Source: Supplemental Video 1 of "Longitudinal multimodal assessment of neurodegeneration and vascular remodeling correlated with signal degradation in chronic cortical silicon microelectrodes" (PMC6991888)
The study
The authors implant recording microelectrodes in the cortex of adult male Thy1-YFP mice under a glass cranial window, and follow blood vessels, neurons and electrical signals in the same animals for months. Control mice receive the window only.

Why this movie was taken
It is an example of the surface (pial) vessel map over time in one window-only mouse, with no electrode. A 2 × 2 mm coverslip lies on the dura over the left motor and somatosensory cortex. Imaging is label-free optical coherence tomography angiography (OCT-A) under isoflurane; grey level comes from differences between repeated scans, so bright means moving blood and dark means no detected motion signal. YFP is not shown. Each frame is an average intensity projection of up to 200 µm below the window, seen from above, one imaging session per frame, aligned by shift and rotation (so image borders can move). General schedule: days 1, 4 and 8 after surgery, then weekly to 6 months, then monthly; the exact days of these frames are not printed. Scale bar 500 µm.

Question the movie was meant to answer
Does the surface vessel map under a cranial window change over long-term imaging, and if so how, where and when?

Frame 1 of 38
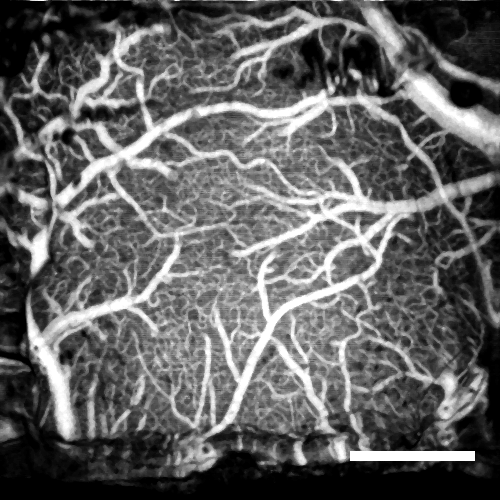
The mouse cortex is fed and drained by a pial network lying on its surface beneath the dura. Arteries branch and interconnect there, then send penetrating arterioles down into a capillary mesh, and ascending venules return the blood to surface veins. Endothelial cells line all of these vessels; smooth muscle adjusts arteriolar diameter, and isoflurane is known to dilate it. The dura carries its own vessels, and it is the layer the craniotomy and glass disturb most directly. With no electrode present, the movie tests whether the surgery and window alone make this map remodel, through widening, pruning or new growth.

At this first session the cortex is well perfused. Broad trunks taper into branches, and a fine capillary mesh fills the spaces between them, so flow reaches the smallest vessels across most of the window. Many short branches end abruptly, probably where they dive below the projected depth. Near one large trunk, a slender vessel crosses over without visibly joining; it could be a pial artery over a vein or a dural vessel, since this contrast reports moving blood but not vessel type. The widest vessel, at the window's corner, is probably a major vein or sinus. Dark patches beside it lack motion signal, which could reflect stalled flow, but shadowing by residual blood or tissue is equally plausible. I see no clear sign of new vessel growth, and this frame serves as the baseline.

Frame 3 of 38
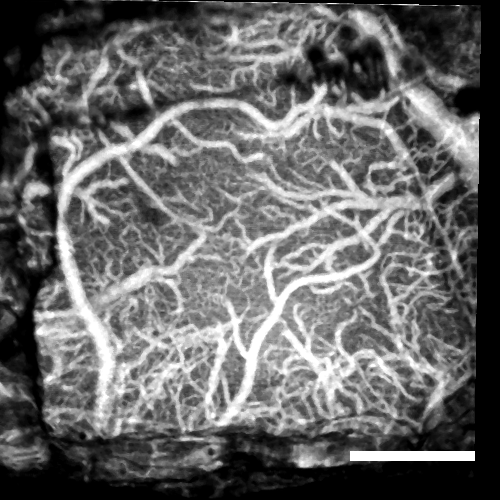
A new vessel network has probably grown in from the craniotomy margin, as wound healing reaches the meninges. The second session still resembled baseline apart from hazy patches at the lower edge. By the third, tangled, crossing vessels line the lower and lateral margins, are coarsest in the lower medial corner, and form a finer tangle beside the presumed sinus (whose side I take as medial). They overlie the pial branches, while the centre keeps its fine capillary mesh. This edge-first, superficial pattern suggests sprouting in the dura or granulation tissue; in other wounds, macrophages gather at vessels and support sprouting over days (PMC6028026), with VEGF driving the endothelium. Reperfusion of existing dural vessels could contribute. The overlying vessels may hide flow beneath: this mouse's deeper capillary map also dims toward the lower margin at this session.

The main pial trunks persist, but the upper trunk bends and the large lateral vessel, previously broken at the window edge, now carries a continuous flow signal about 150–200 µm farther inward, with vascular tissue exposed on its outer side. The central trunk hardly moves, so the lateral cortex or meninges probably shifted as swelling changed, relieving compression or shadowing. Dark patches beside the presumed sinus persist, so their cause remains unresolved.

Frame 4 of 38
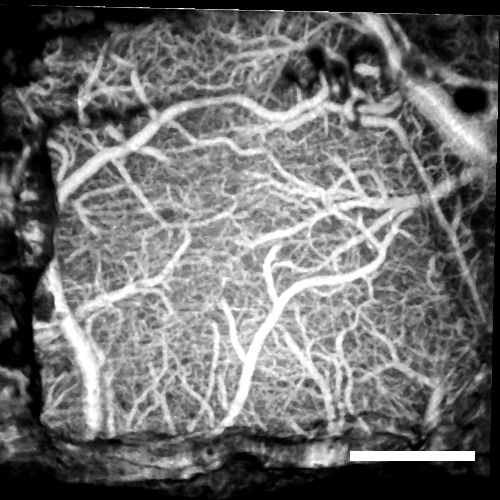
The marginal network is probably remodelling from a coarse early plexus into a finer one. The thick, tangled vessels along the lower and lateral margins have thinned or lost detectable flow, so the pial branches beneath now show through, and a fine mesh covers the window more evenly, including the centre. In healing skin wounds, sprouts overgrow into an immature network that is then pruned (PMC6057962); falling VEGF and pericyte cover probably narrow the rest. The central mesh could be this network spreading inward, or cortical capillaries brought into the projected depth; a top view cannot separate them.

The main pial tree keeps its branching, though the tributary beside the large lateral vessel looks narrower, perhaps from lower flow or less dilation. That lateral vessel moves outward again by only about 50–100 µm and stays roughly 100 µm inward of its position two sessions ago, so the displacement is partly reversed, as if some swelling had settled. It is interrupted at the window edge again, so its visible continuity did not last. Beside the presumed sinus, looping vessels now carry signal within part of the dark area, which fits clearing blood or returning flow.

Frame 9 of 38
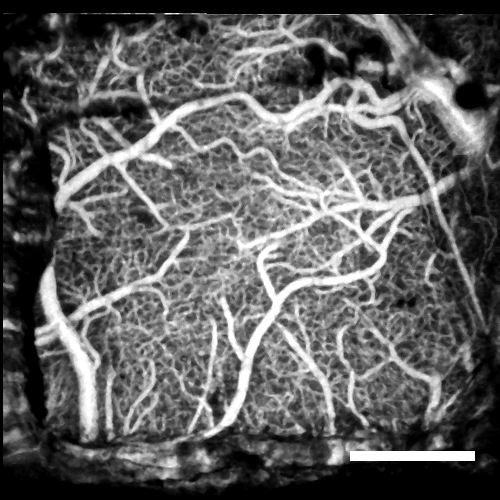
The surface map is settling: the marginal network keeps pruning while the pial tree holds its branching. If sessions followed the schedule, this took about five weeks. Several thin vessels overlying the lower margin fade, including one of a close parallel pair, while others persist as single, smoother channels. Low-flow vessels probably regress as healing quiets, although stalled flow would look the same. The mesh now reads as a sharper honeycomb, perhaps cortical capillaries seen through clearer, less vascular meninges.

Beside the presumed sinus, the broken trunk gains a continuous, looping path by the middle of the interval and keeps it. Clearing blood could have unmasked this path, or flow could have resumed. The large lateral vessel regains its smooth outline early, which fits relief of compression or shadowing. The branch I called its tributary appears to cross it and continue outward, so it may be an artery. Through fine links, that branch approaches its central neighbours, possibly as a pial collateral; part of this chain was already faintly visible.

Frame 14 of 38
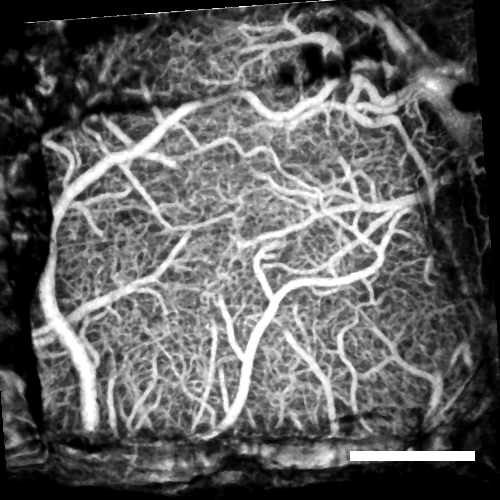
The pial network keeps its central layout, and most of the change is at the window margin. With the main branches and capillary honeycomb preserved over roughly another five weeks, if sessions were weekly, the early remodelling has largely quieted.

The large lateral vessel reconnects with the upper trunk along the window edge by the middle of the interval and stays connected, so the two are probably segments of one vessel, likely a vein. Small tissue displacement or clearer optical access could have exposed the link.

Elsewhere the margin loses signal. The long, straight medial vessel fades gradually beyond its crossing, the trunk beneath it now stops near the same line, and the upper trunk dims at its apex. Because neighbouring vessels fade together, thickening dura or regrowing bone blocking the light is more likely than pruning; reduced flow remains possible. The looping path beside the presumed sinus is broken again, so the continuity I described earlier was not lasting.

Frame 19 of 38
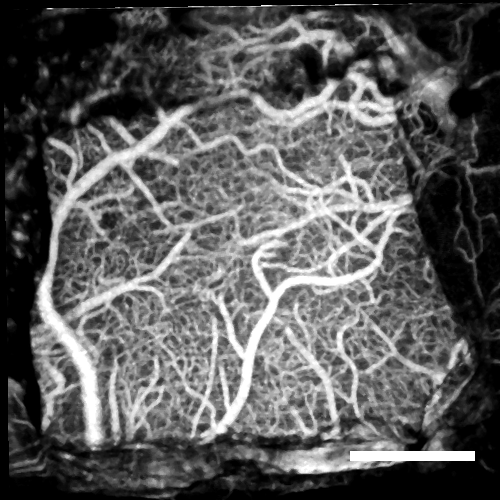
Healing tissue, probably regrowing bone or thickened dura, is advancing from the medial margin over a cortex whose vessels remain largely stable. A dark wedge with a sharp oblique border extends inward during the first half of this interval, then mostly holds. It cuts off the descending medial vessel, the end of the pial trunk and the capillary mesh along one line. That shared boundary strengthens the case for blocked light over pruning, since vessels of such different sizes would rarely regress together. The wedge carries its own sparse, slender branching vessels, partly visible earlier and now clearer, which suggests living, perfused tissue. In healing mouse skull lesions, bone grows in from the injured edge into tissue that is already vascularised and perfused (PMC11150404).

The upper trunk shows a reversible loss. Its dimming apex disappears into the background by mid-interval, then partly returns at the last sessions, and the looping path beside the presumed sinus is bridged again in the second half. Changing optical access explains this better than regression, although a temporary fall in flow is possible.

Lateral to the large presumed vein, a zigzag vessel and its side branch become distinct by mid-interval and persist. Widening, renewed flow or unmasking could explain this. Centrally, the pial branching and honeycomb persist.

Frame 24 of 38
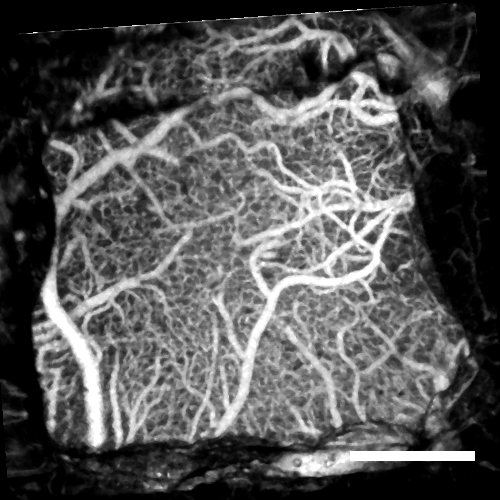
The cortical network keeps its layout while its main change moves to the lateral edge, where the large presumed vein almost loses its visible link to the upper trunk. That segment dims and thins from the first sessions and is a faint thread by the last, yet the vein just below stays wide and well perfused. An advancing bone or tissue edge, or slight sinking or shifting of the vein beneath it, is therefore more likely than true constriction; local compression remains possible. The dark border above the upper trunk also broadens by the last session, cutting short small side branches, which fits the same encroachment. The trunk's own apex does the opposite and is continuous again, so no single front covers this whole edge.

The zigzag vessel beyond the vein becomes fragmented, so its persistence noted earlier was not lasting. Near the medial pial trunk, an arching vessel that was already faintly present and some fine branches become more distinct from mid-interval on, perhaps through arteriolar dilation, modest remodelling or a depth shift. The medial wedge barely advances, suggesting that healing has slowed there.

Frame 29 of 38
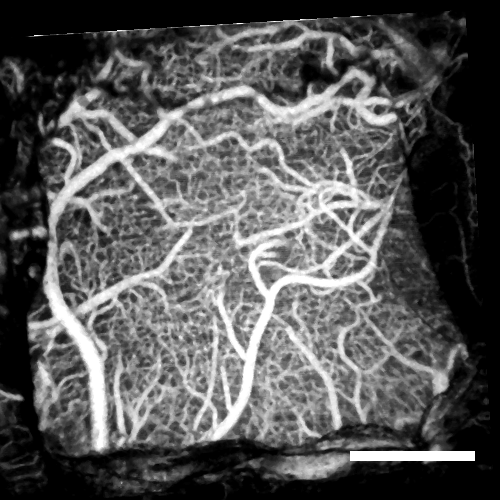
The cortex's lateral vessels regain their visible connections, which shows that perfusion had survived beneath the obscured margin. The thread-like link between the large presumed vein and the upper trunk stays thin for most of the interval, then is broader and continuous at the last session. At that session the dark border above the trunk also largely clears, and the cut-off side branches extend to a wide vessel within capillary mesh. Such joint recovery fits unmasking, probably by tissue shift, better contact with the glass or remodelling of overlying tissue; relieved compression could contribute. My earlier idea of steadily advancing bone at this edge is therefore weakened. The jump may span a longer gap, if monthly sessions had begun.

The medial margin does the opposite. From mid-interval, haze replaces capillary mesh beside the wedge, and the pial trunk's end tapers to a thin point, although the wedge border barely moves. Thickening dura or thin new bone is probable. Over the same sessions the arch beside the trunk thickens and draws close to a parallel neighbour, so the trunk's end may also be losing flow that is rerouted through the arch; this is a guess, since flow direction is not measured. The central pial tree holds its layout.

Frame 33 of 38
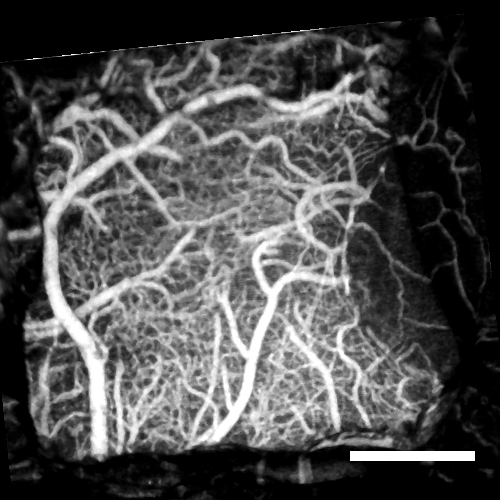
Healing tissue has resumed its advance from the medial margin, and it appears to be vascularised as it goes. The area that was hazy becomes a sharply bordered dark zone by the middle of the interval, then spreads, moving the edge of visible mesh inward by about 150 µm in all. It cuts off the pial trunk's upturned end and the capillary mesh. The trunk stays wide right up to the border, which favours blocked light over pruning, though local flow loss remains possible.

Inside the zone, slender branching vessels emerge faintly and are distinct by the last session, approaching the wedge's own sparse network. New bone or thickened dura carrying its own vessels would explain this, so my earlier idea that healing had slowed there described only a pause.

At the last session, the arch and the upper medial trunk close into a loop just short of the border, so some pial flow may have been rerouted. Fine vessels cross the lower trunk near the border, and the branch toward the lower medial corner gives way to thin, irregular vessels. Renewed meningeal sprouting is plausible, but unmasking or a depth shift could contribute. The central pial tree persists. The lateral vein's link to the upper trunk pinches almost shut at the first session, then is continuous and brighter by the end.

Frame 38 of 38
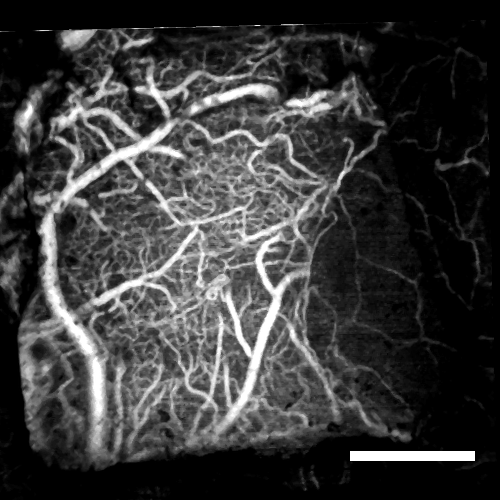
Healing tissue from the medial margin makes its largest late advance, while the central pial tree keeps its layout. The dark medial area grows by about half, from roughly 0.47 to 0.71 mm², mostly by the middle of the interval. It engulfs the lower medial mesh, then creeps farther, and shortens the pial trunk's horizontal end by about 150 µm; that end still stays wide up to the border.

Slender vessels align along the advancing front, while a sparse branching network within the zone is redrawn between sessions. Perfused bone or thickened dura with a vascular leading edge would explain this, probably through sprouting and pruning, though depth shifts could also change which vessels show. The arch near the medial trunk loses its medial crown, but its lateral limb persists, straightened into an oblique course that meets the front vessels. It was therefore redrawn rather than lost, and whether it is pial or meningeal stays open.

The upper trunk also breaks beyond its apex, through shadowing or reduced flow. Centrally, loops already gathered at the tip of a pial branch sharpen into a small coil, so local remodelling cannot be excluded. At the last session the mesh in the lower lateral corner fades to haze, which a single session cannot show to be lasting. Overall, lasting change concentrates at the margins and probably above the cortex.

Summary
Pial arteries and veins on the cortical surface feed and drain the capillary mesh, beneath a dura that carries its own vessels. At frame 1 the cortex was well perfused. By frame 3, about day 8 if sessions followed the schedule, tangled vessels lay over the pial branches at the lower and lateral margins and in the lower medial corner, probably sprouts from inflamed, healing meninges. The large lateral vein shifted inward at the same session and only partly returned. The tangle thinned by frame 4 (about two weeks), then was pruned further to frame 9 (about seven weeks), while the pial tree kept its branching. From frames 9 to 19 (to about four months), the medial margin dimmed and a sharp dark wedge formed, probably regrowing bone or thickened dura. Other losses reversed: the upper trunk's apex vanished around frames 16–17 and returned, and the lateral vein's link to that trunk faded from frame 20, recovered at frame 29, nearly broke at frame 30 and was solid from frame 32. This fits changing optical access. After about six months, the medial zone advanced again (frames 29–38), carrying slender vessels of its own and cutting off pial trunks at its border. Most central pial trunks persisted throughout.

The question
Yes, the visible map changes, in two main phases. An early, margin-first phase adds overlying vessels (frames 1–3), then thins and prunes them (frames 4–9). A slower phase hides the medial map beneath an advancing, sparsely vascularised zone (frames 14–19, then 29–38). The central pial layout is mostly stable, apart from a lasting early displacement of the lateral vein and late changes in small vessels.

The movie answers this partly. When and where the map changes is clear in session order, but the days are not printed. How it changes is less certain, because a projection cannot separate dura from pia, or blocked light from lost flow. The same mouse's deeper capillary map keeps its central signal while its medial side also goes dark between frames 19 and 33; blocked light would do this, but so would lost flow. One mouse without an unoperated comparison cannot show whether the window caused the change.

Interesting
1. The late medial zone carries slender branches, and vessels align along its front (frames 33–38). Vascularised bone or dura could be advancing with a leading edge of vessels; in mouse skull lesions, bone-forming cells invade tissue that is already perfused (PMC11150404). I am moderately confident. Depth-resolved OCT, micro-CT and histology for bone and endothelium would test this.

2. Near the zone, an arching vessel thickens while the medial trunk's end tapers (frames 24–30), closes a loop with that trunk by frame 33, then straightens. Pial flow could be rerouting around a hidden or compressed trunk. Confidence is low, because partial shadowing and merging neighbours would look similar. Doppler flow direction and smooth-muscle labelling would help; they would also show whether the lateral branch that crosses the presumed vein is an artery with pial collaterals.

3. Loops at the tip of a central branch, present from about frames 14–19, gather by frames 29–31 and sharpen into a coil by frame 38. The thin wavy vessel below the upper trunk becomes slightly more tortuous (path length over straight distance about 1.10 at frame 1 and 1.17 at frame 38). Ageing, altered flow or local angiogenesis are possible. Confidence is low, because a depth shift could reveal existing loops. Two-photon angiography with flow measurement, including age-matched mice imaged once, would help.

